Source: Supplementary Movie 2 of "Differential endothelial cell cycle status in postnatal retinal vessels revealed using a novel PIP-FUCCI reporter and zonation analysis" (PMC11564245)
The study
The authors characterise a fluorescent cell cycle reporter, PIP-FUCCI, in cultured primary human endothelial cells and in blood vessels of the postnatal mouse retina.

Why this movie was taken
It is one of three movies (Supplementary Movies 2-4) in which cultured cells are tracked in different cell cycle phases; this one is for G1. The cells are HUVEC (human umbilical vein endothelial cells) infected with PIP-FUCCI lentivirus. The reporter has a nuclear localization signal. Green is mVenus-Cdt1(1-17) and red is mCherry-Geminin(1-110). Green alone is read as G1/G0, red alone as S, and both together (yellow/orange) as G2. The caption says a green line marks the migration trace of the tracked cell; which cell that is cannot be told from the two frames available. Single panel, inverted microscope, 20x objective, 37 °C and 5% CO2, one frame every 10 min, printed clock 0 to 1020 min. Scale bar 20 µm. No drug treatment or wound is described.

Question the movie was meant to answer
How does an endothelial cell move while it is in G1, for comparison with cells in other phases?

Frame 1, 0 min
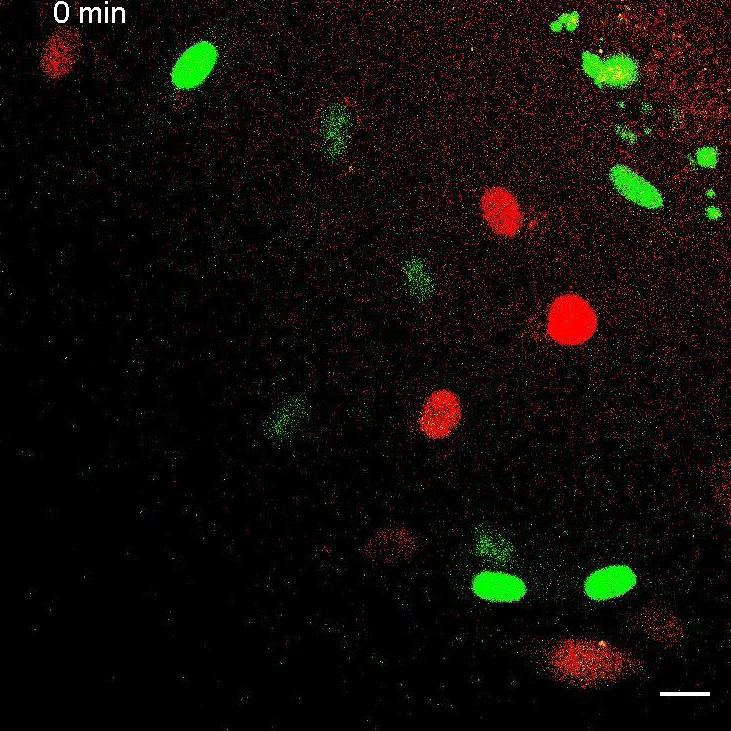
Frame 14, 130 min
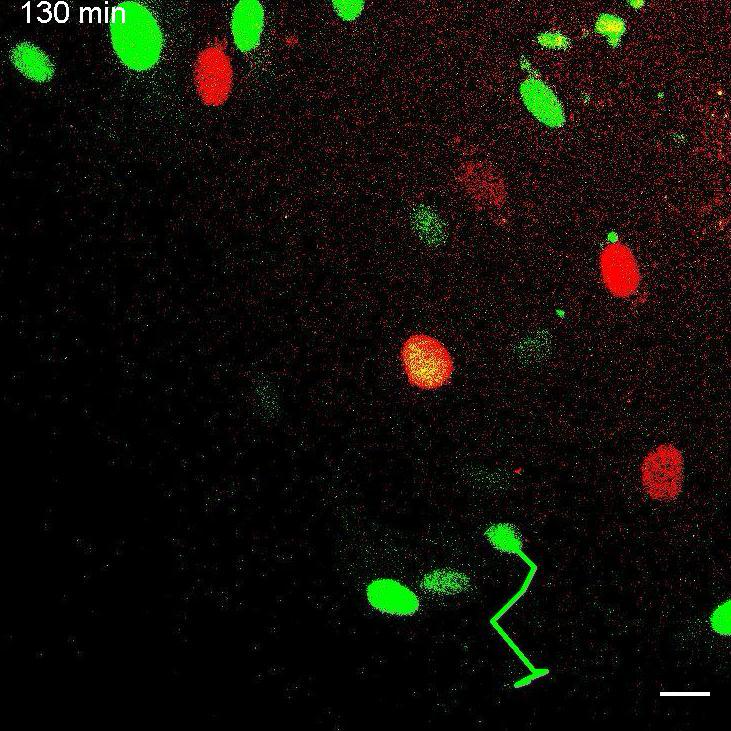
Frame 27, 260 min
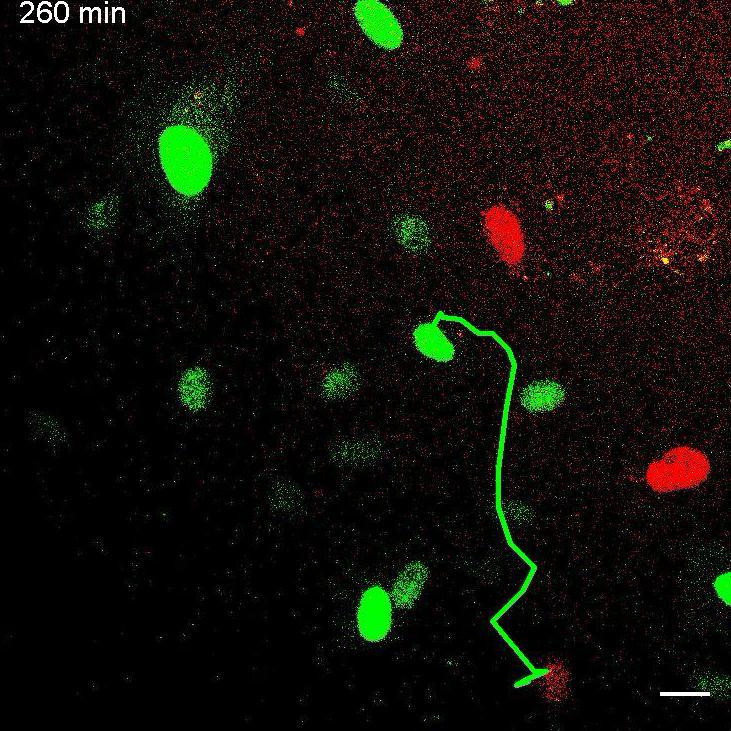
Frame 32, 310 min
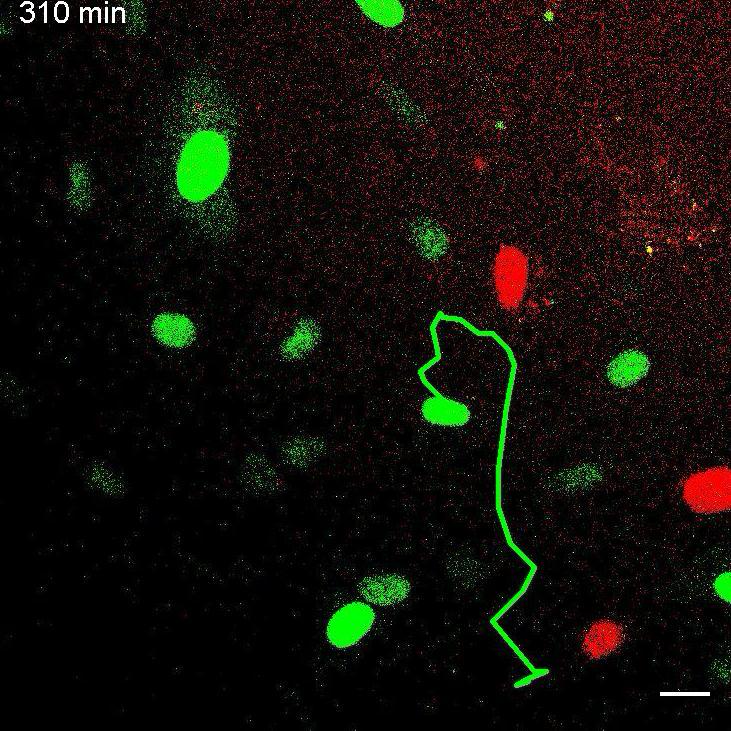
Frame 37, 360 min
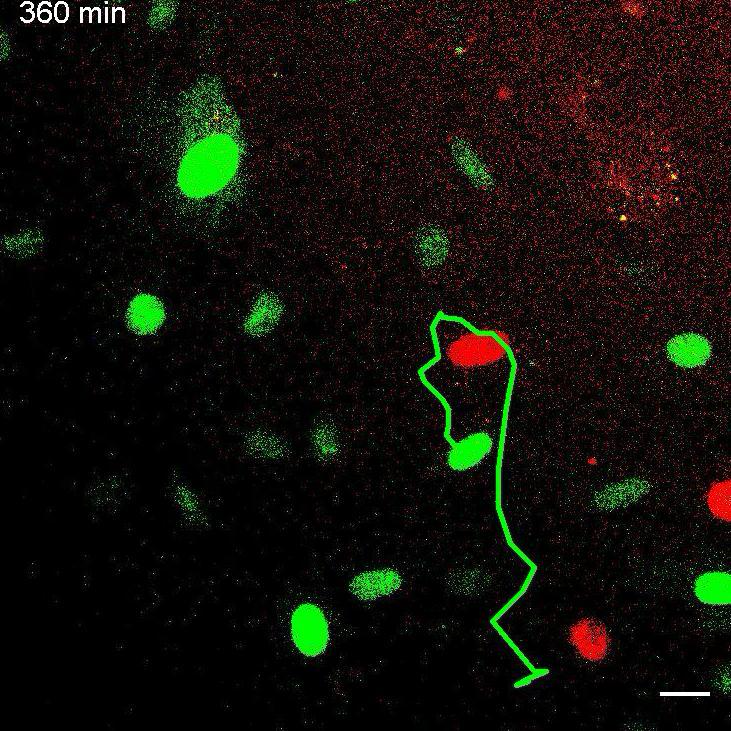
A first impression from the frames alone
Several cells seem to enter mitosis while still elongated, and the released Geminin briefly outlines their shape. Seen: when nuclear Geminin disperses, the haze is roughly round in some cells (20, 670 min) but strongly elongated in others (0, 200, 230, 460 min). The 230 min haze is several nuclear lengths long and narrow. Known: after envelope breakdown a nuclear reporter fills the cell, so the haze should approximate mitotic cell shape. Mitosis without full rounding has been described in elongated cells, including endothelial cells. Inference: one culture may contain both rounding and non-rounding divisions, and this reporter could score them without a membrane label. The notes treat every haze as the same event.

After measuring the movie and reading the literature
Some long mitotic cells later round up
When the nucleus of a cultured human vein endothelial cell opens for division, the released reporter sometimes fills a long rather than a round shape (3 of 12 events were clearly long); two of those three became rounder over the next frames and gave daughters, so one snapshot cannot sort cells into two kinds of division.

The decisive tests could not be run: there is no membrane or phase channel, no DNA dye, and only one frame per 10 min. What follows concerns reporter shape in 12 events, not proven cell shape at a known mitotic stage.

When an endothelial cell enters mitosis the nuclear envelope opens and the reporter floods the cell body until Geminin is destroyed. The first reader noticed that this haze is round in some HUVEC and long in others, and suggested rounding and non-rounding divisions in one dish.

The shapes are real. In Movie 2 the 20 min haze has an aspect ratio of 1.03, while those at 230 and 450-460 min reach 2.1-2.5, one frame after compact nuclei of 1.07-1.18. Blur and noise cannot create this. Over four movies 3 of 12 events are above 2 in the first haze frame. The 0 min example is probably anaphase and the 200 min one is cut by the frame edge. Two masses follow at 0, 160, 460 and 670 min; the 230 min cell leaves only one mass I could follow, so its division is unproven.

The two-class reading is not established. Of the three strongly elongated events, two become rounder before daughters appear. Movie 4 goes 3.0, 2.58, 1.80, 1.55 and then divides, and the 460 min cell falls from 2.2 to 1.64, though partly edge-cut. The third, at 230-240 min, stays at 2.4-2.5 until Geminin is lost and speaks for the first reader. Nor is rounding the general trend: of 10 events with two or more haze frames, three fall, three are flat and four rise. Two rises (670 min, Movie 1 start) lead straight into division and fit anaphase elongation; one is nearly faded; the 200 min rise is unexplained. One frame therefore mixes starting shape, unfinished rounding and anaphase, and cannot label a division type.

Little is left as new. PMC7619237 reports that elongated HUVEC in 2D retract to a metaphase ratio near 1 and keep their shape mainly in 2.5D or 3D. Our last-haze values of 1.55 and 1.64 before two masses look higher but are unstaged. Prometaphase elongation and incomplete rounding are described in other cells (PMC12193269). HeLa rounding takes about 14 min, beginning before nuclear opening (PMC3763371); the 30 min seen in Movie 4 is one cell.

The source paper does not measure mitotic shape. Observation confirmed; interpretation partly supported; a new case of a known behaviour.

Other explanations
1. Two division modes, rounding and non-rounding (first reader). For: 1 of 3 strongly elongated events (230/240 min) does not shorten while visible; the 200 min haze lengthens. Against: 2 of 3 shorten, including the longest; first-haze values spread 1.03-3.0 with intermediates. Likelihood 0.2 that at least one division here stays unrounded through metaphase.
2. Elongated hazes are all anaphase/telophase. For: fits 0 min, 680 min and Movie 1 at 10 min. Against: at 230 and 450 min and in Movie 4 elongation is in the first frame after an intact nucleus, and in two of these it then falls. Likelihood 0.05 as sole cause.
3. Nuclear rupture or death without division. For: only one faint mass followed after 230-240 min, beside debris; no clear pair after the edge-cut 200 min event; pairing not established for every event. Against: two masses follow at 0, 160, 460 and 670 min in Movie 2 and in Movie 4. Likelihood 0.15-0.2 for the 230 min event, under 0.05 for the set.
4. Blur, noise or saturation artefact. Against: a check and threshold stability. Under 0.03.

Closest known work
Nearest, passages read: PMC7619237. Same cell type (HUVEC), same question. Human endothelial cells in 2D round to metaphase AR ~1 whatever their interphase shape, elongated ones retracting more; 2.5D/3D, or reduced contractility on long micropatterns, gives shape-preserving "isomorphic" divisions. This already covers elongated cells that shorten in mitosis. Left as new: only that reporter release shows the shortening without a membrane label, and that some last-haze values are above 1 (stage unknown).
PMC12193269 (passages read): HeLa and 3T3 keep a transient prometaphase long axis before rounding; some cells on silanized glass never fully round. Same phenomenon, other cells.
PMC3763371 (passages read): HeLa rounding takes 13.6 min, starting about 6 min before NEBD; in Movie 4 shortening continues 30 min after reporter release (one cell).
PMC4610218 (passages read): zebrafish endothelial tip (15) and stalk (10) cells round.
PMC5778756 (passages read): artificially flat mitotic HeLa.
PMC11219882 (passages read): reporter in primary intestinal cells; passages returned say nothing on haze shape.
Searches 26-28, 33, 34 found no paper scoring mitotic shape by FUCCI/Geminin dispersal; only open PMC titles and abstracts were searched.

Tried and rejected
- My first version said long and round shapes are largely different moments of one process: narrowed, because only 3 of 10 multi-frame events become rounder.
- Claim that HUVEC do most of their rounding after nuclear opening: dropped, because shape before opening was not visible.
- Single-frame AR as a class label: rejected, AR changes 3.0 to 1.55 in one cell.
- Daughter symmetry of the 230 min cell: only one faint mass traceable.
- Daughters of the 200 min cell: edge-cut, unclear.
- 70 min haze: too weak.
- Interphase cell shape: no cell-body signal in most cells.
- Integrated Geminin: red channel saturated.
- Left cell in Movie 3 at 430-490 min: granular, no daughters in frames viewed; not counted.

